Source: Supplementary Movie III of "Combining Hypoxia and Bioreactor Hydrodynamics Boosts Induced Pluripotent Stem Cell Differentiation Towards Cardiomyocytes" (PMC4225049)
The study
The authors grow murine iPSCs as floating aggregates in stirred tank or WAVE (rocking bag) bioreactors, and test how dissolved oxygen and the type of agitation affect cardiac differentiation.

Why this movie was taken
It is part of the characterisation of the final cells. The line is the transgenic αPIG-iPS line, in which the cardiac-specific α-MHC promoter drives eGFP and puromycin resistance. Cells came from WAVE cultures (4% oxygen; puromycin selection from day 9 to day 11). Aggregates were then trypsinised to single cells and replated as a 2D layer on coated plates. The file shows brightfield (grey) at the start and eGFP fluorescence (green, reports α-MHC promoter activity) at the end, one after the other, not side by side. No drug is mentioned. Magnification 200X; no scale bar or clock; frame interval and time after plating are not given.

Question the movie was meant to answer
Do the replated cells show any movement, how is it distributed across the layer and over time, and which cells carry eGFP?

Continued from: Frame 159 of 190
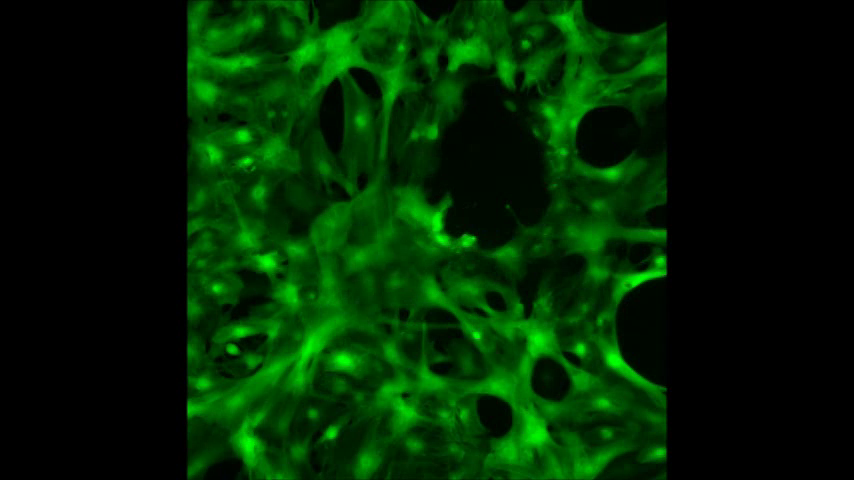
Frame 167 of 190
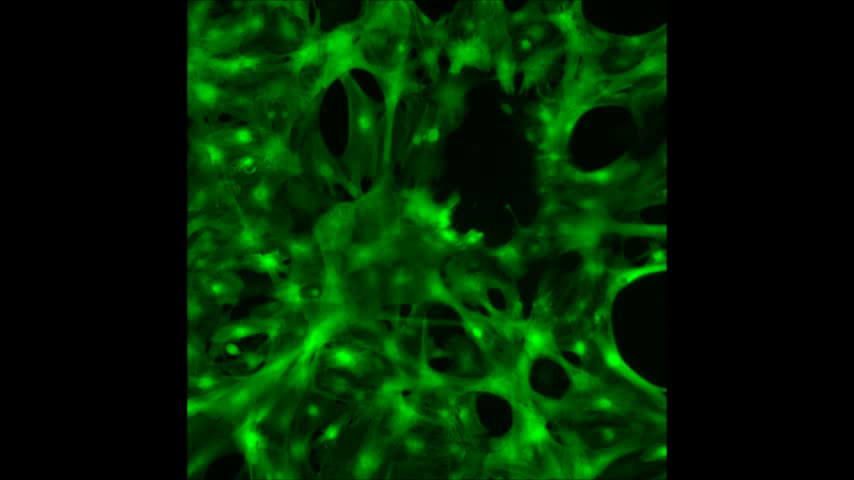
The α-MHC-active layer relaxes at frame 164: the eGFP-positive band right of the central opening swings back left, the oval opening regains its broad, tilted outline, the opposite patch moves right and the lens-shaped opening widens. This is the recovery of frame 114 shown again, so it confirms the earlier reading without adding a beat. Falling calcium would release the sarcomeres, letting stretched junctions and anchors recoil; any staggering between the sides is lost in the five-frame hold.

A thin, bright-tipped process reaches into the central opening. Its tip has kept the same place through the contracted and relaxed views of this clip, including frames 109, 119 and 129, while tissue on either side shifted. It is probably a protrusion or retraction fibre attached to the plate, suggesting that substrate adhesion resists the pull locally.

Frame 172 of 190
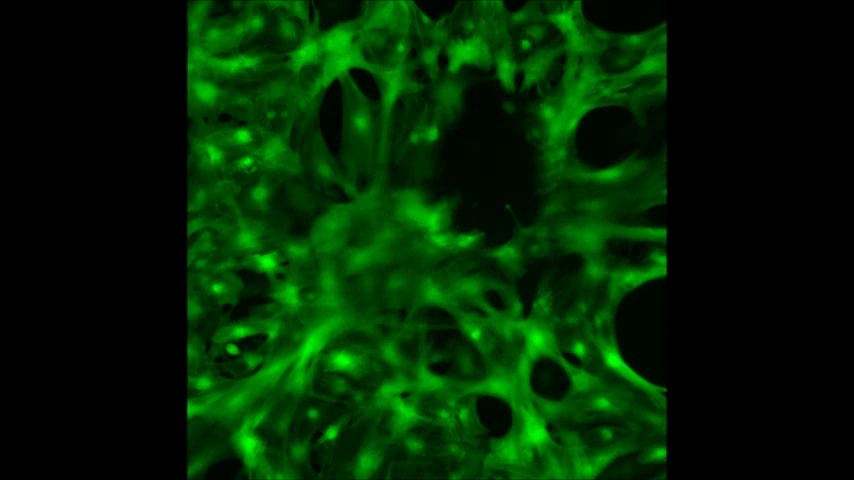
The α-MHC-active layer contracts at frame 169 and keeps that shape through frame 172, but this is the contraction of frame 119 replayed. The band right of the central opening moves right, the bright patch and tissue column on the other side move left about twice as far, and the lens-shaped opening narrows.

What the repeat shows well is how unevenly the sheet blurs. Cells left of and below the centre lose their detail and their small slits, while far-left cells stay sharp and nearly still. A whole-field focus change is therefore unlikely; the central tissue probably moved during the exposure or slightly out of focus. Positive cells around the small lower-right openings shift only a little, perhaps because they are firmly anchored or lie off the main line of pull.

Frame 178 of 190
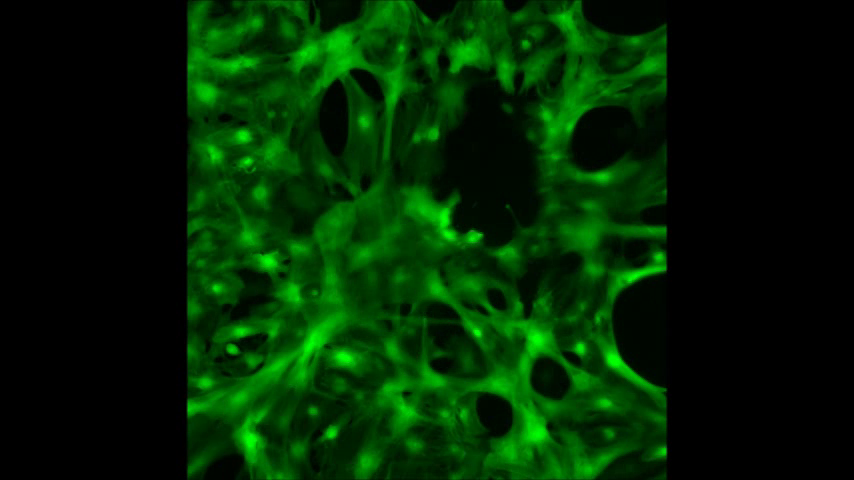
The α-MHC-active layer relaxes at frame 174 and holds that shape through frame 178, repeating the pictures of frames 124–128. The band right of the central opening moves back left, the patch and tissue column on the other side shift right, the lens-shaped opening widens and slits reopen below the centre, consistent with recoil as calcium falls and crossbridges release. Recovery is incomplete: compared with the rest seen at frame 134, both margins of the central opening are still drawn slightly apart.

Because this part of the clip is a replay, the alternation of contracted and relaxed shapes from frame 159 to 178 is not fresh evidence that the tissue regains its shape. That evidence comes from brightfield, where successive beats returned to nearly the same resting outline without obvious tearing.

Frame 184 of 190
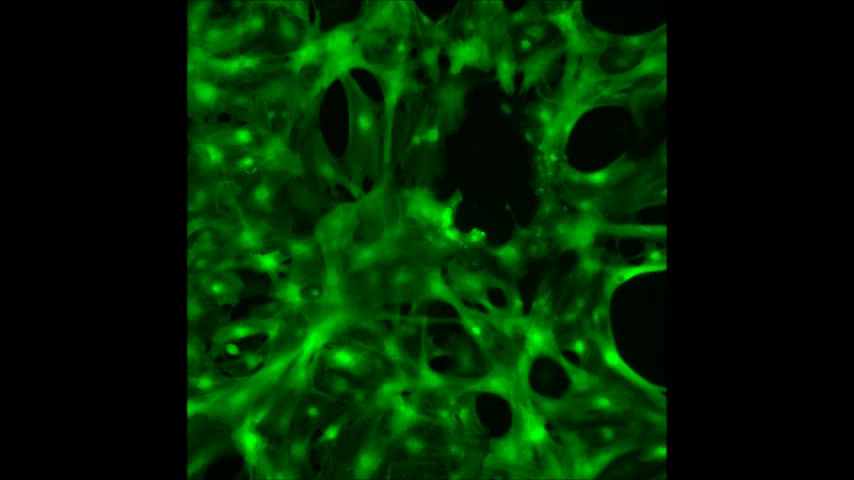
The α-MHC-active layer shows its frame 129 contraction again at frame 179 and its frame 134 relaxation again at frame 184. The pull is a full one: the tissue left of the central opening moves left more than twice as far as the band on its right moves right, the oval opening is rounded, the lens-shaped opening narrows, and cells below the centre blur. Far-left cells barely move.

At frame 184 both sides lie closer together than at frame 178, the oval opening tilts more, and sharp puncta stand out along the margins. Frames 174–178 were therefore incompletely relaxed on both sides, either late in recovery or early in the next pull, and the later picture is the fuller rest. Since each picture is held for five frames, this does not show which side recovers first. The thin process again keeps its tip fixed.

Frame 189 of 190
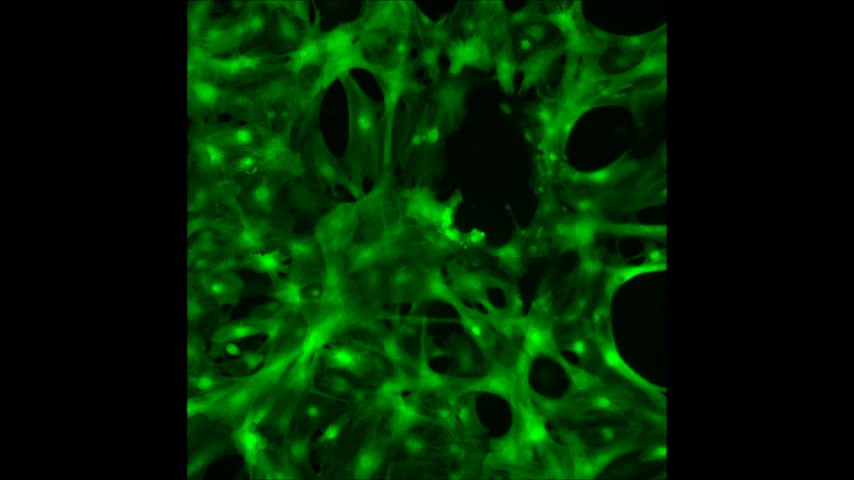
The α-MHC-active layer stays relaxed from frame 184 through 189, with no new beat. The oval opening keeps its tilted outline, the lens-shaped opening stays wide, and the slits below the centre remain open. The cells have not moved measurably apart from faint softening near the oval opening, so frame 189 is probably still the frame 184 exposure and adds no second sample of rest.

Across the movie, the replated cells twitch repeatedly and return to nearly the same shape, which supports working contractile machinery and elastic junctions and anchors. Brightfield carries the timing evidence: six onsets at intervals of 11, 15, 22, 15 and 10 frames, irregular if frame timing is even. Displacement is largest around the central opening, but shortening lies mainly in the surrounding flanks, so much of the moving centre is probably towed. eGFP covers most of the tissue, including nearly still cells at the far left. Promoter activity therefore marks cardiac identity more widely than visible movement, and without calcium or voltage imaging the force-generating cells cannot be named.

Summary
Replated mouse iPSC-derived cells form a connected sheet with openings that beats spontaneously. Probably, depolarisation admits calcium, sarcomeres shorten and junctions pass force to neighbours; calcium removal and elastic recoil then restore the shape. Neither calcium nor voltage was imaged.

In brightfield, tissue flanking the central opening pulls apart abruptly and squeezes the oval opening at frames 9, 20, 35, 57, 72 and 82, at intervals of 11, 15, 22, 15 and 10 frames, irregular if frame timing is even. Recovery is slower and uneven, and the tissue left of the opening recoils slightly past rest before settling. Displacement is largest beside the opening, but the flank toward the far left shortens by roughly 10% while the bridge below the opening is stretched, so the centre is probably towed by the tissue around it.

The view changes from about frame 81 to eGFP, which reports α-MHC promoter activity in strands across most of the layer. This is a separate recording, since its tissue is at rest while the brightfield sheet is contracted at frames 85–86. Each picture is held for five frames. Contractions appear at frames 109, 119 and 129 and the fullest rest at 134–142; from frame 144 the same ten-picture clip is replayed, so frames 144–190 contain no new beats. Beat rate and duration cannot be read from it.

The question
The movie answers partly. Movement is clear: the sheet twitches and returns repeatedly (six brightfield onsets; eGFP frames 109, 119 and 129). It is strongest around the central opening, extends along a strand toward the lower-left corner, and is weak at the far left margin. Each beat involves several regions together; spacing is irregular, but real rate cannot be given without a frame interval.

eGFP lies above background over roughly 85% of the field, and most of the remainder is openings. Positive cells occur in the moving tissue, in the shortening flank and in nearly still areas, while parts flanking and below the central opening are dim. The movie does not show which positive cells generate force and which are towed, or whether dim cells are non-myocytes.

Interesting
1. The most displaced cells are probably not the ones pulling. In brightfield beats (frames 9, 20, 35, 57) the left flank shortens and the tissue beside and below the central opening lengthens; passive stretch of the centre has been suggested in human iPSC-cardiomyocyte sheets (PMC7511828). Confidence is good for the strain pattern and moderate for its cause. Traction-force microscopy with calcium imaging, before and after blebbistatin, would test it.

2. The right side of the central opening leads the left in recovery after brightfield beats (frames 12, 22, 37, 60, 77) and also in contraction when the rise is caught (frames 72–75 and 82–85). That favours earlier activation or faster force build-up on the right over slow calcium removal on the left alone. Confidence is moderate, because pictures change only every two or three frames. Fast voltage or calcium mapping with pacing from either side would decide.

3. Many eGFP-positive cells at the far left barely move (brightfield frames 9 and 57; eGFP frames 109 and 129). They may shorten little because they are firmly anchored, have immature sarcomeres or are poorly coupled; eGFP may also outlast promoter activity. The mismatch is well supported, its cause unknown. Calcium imaging with local pacing, then α-actinin and connexin-43 staining of the same field, would separate these.

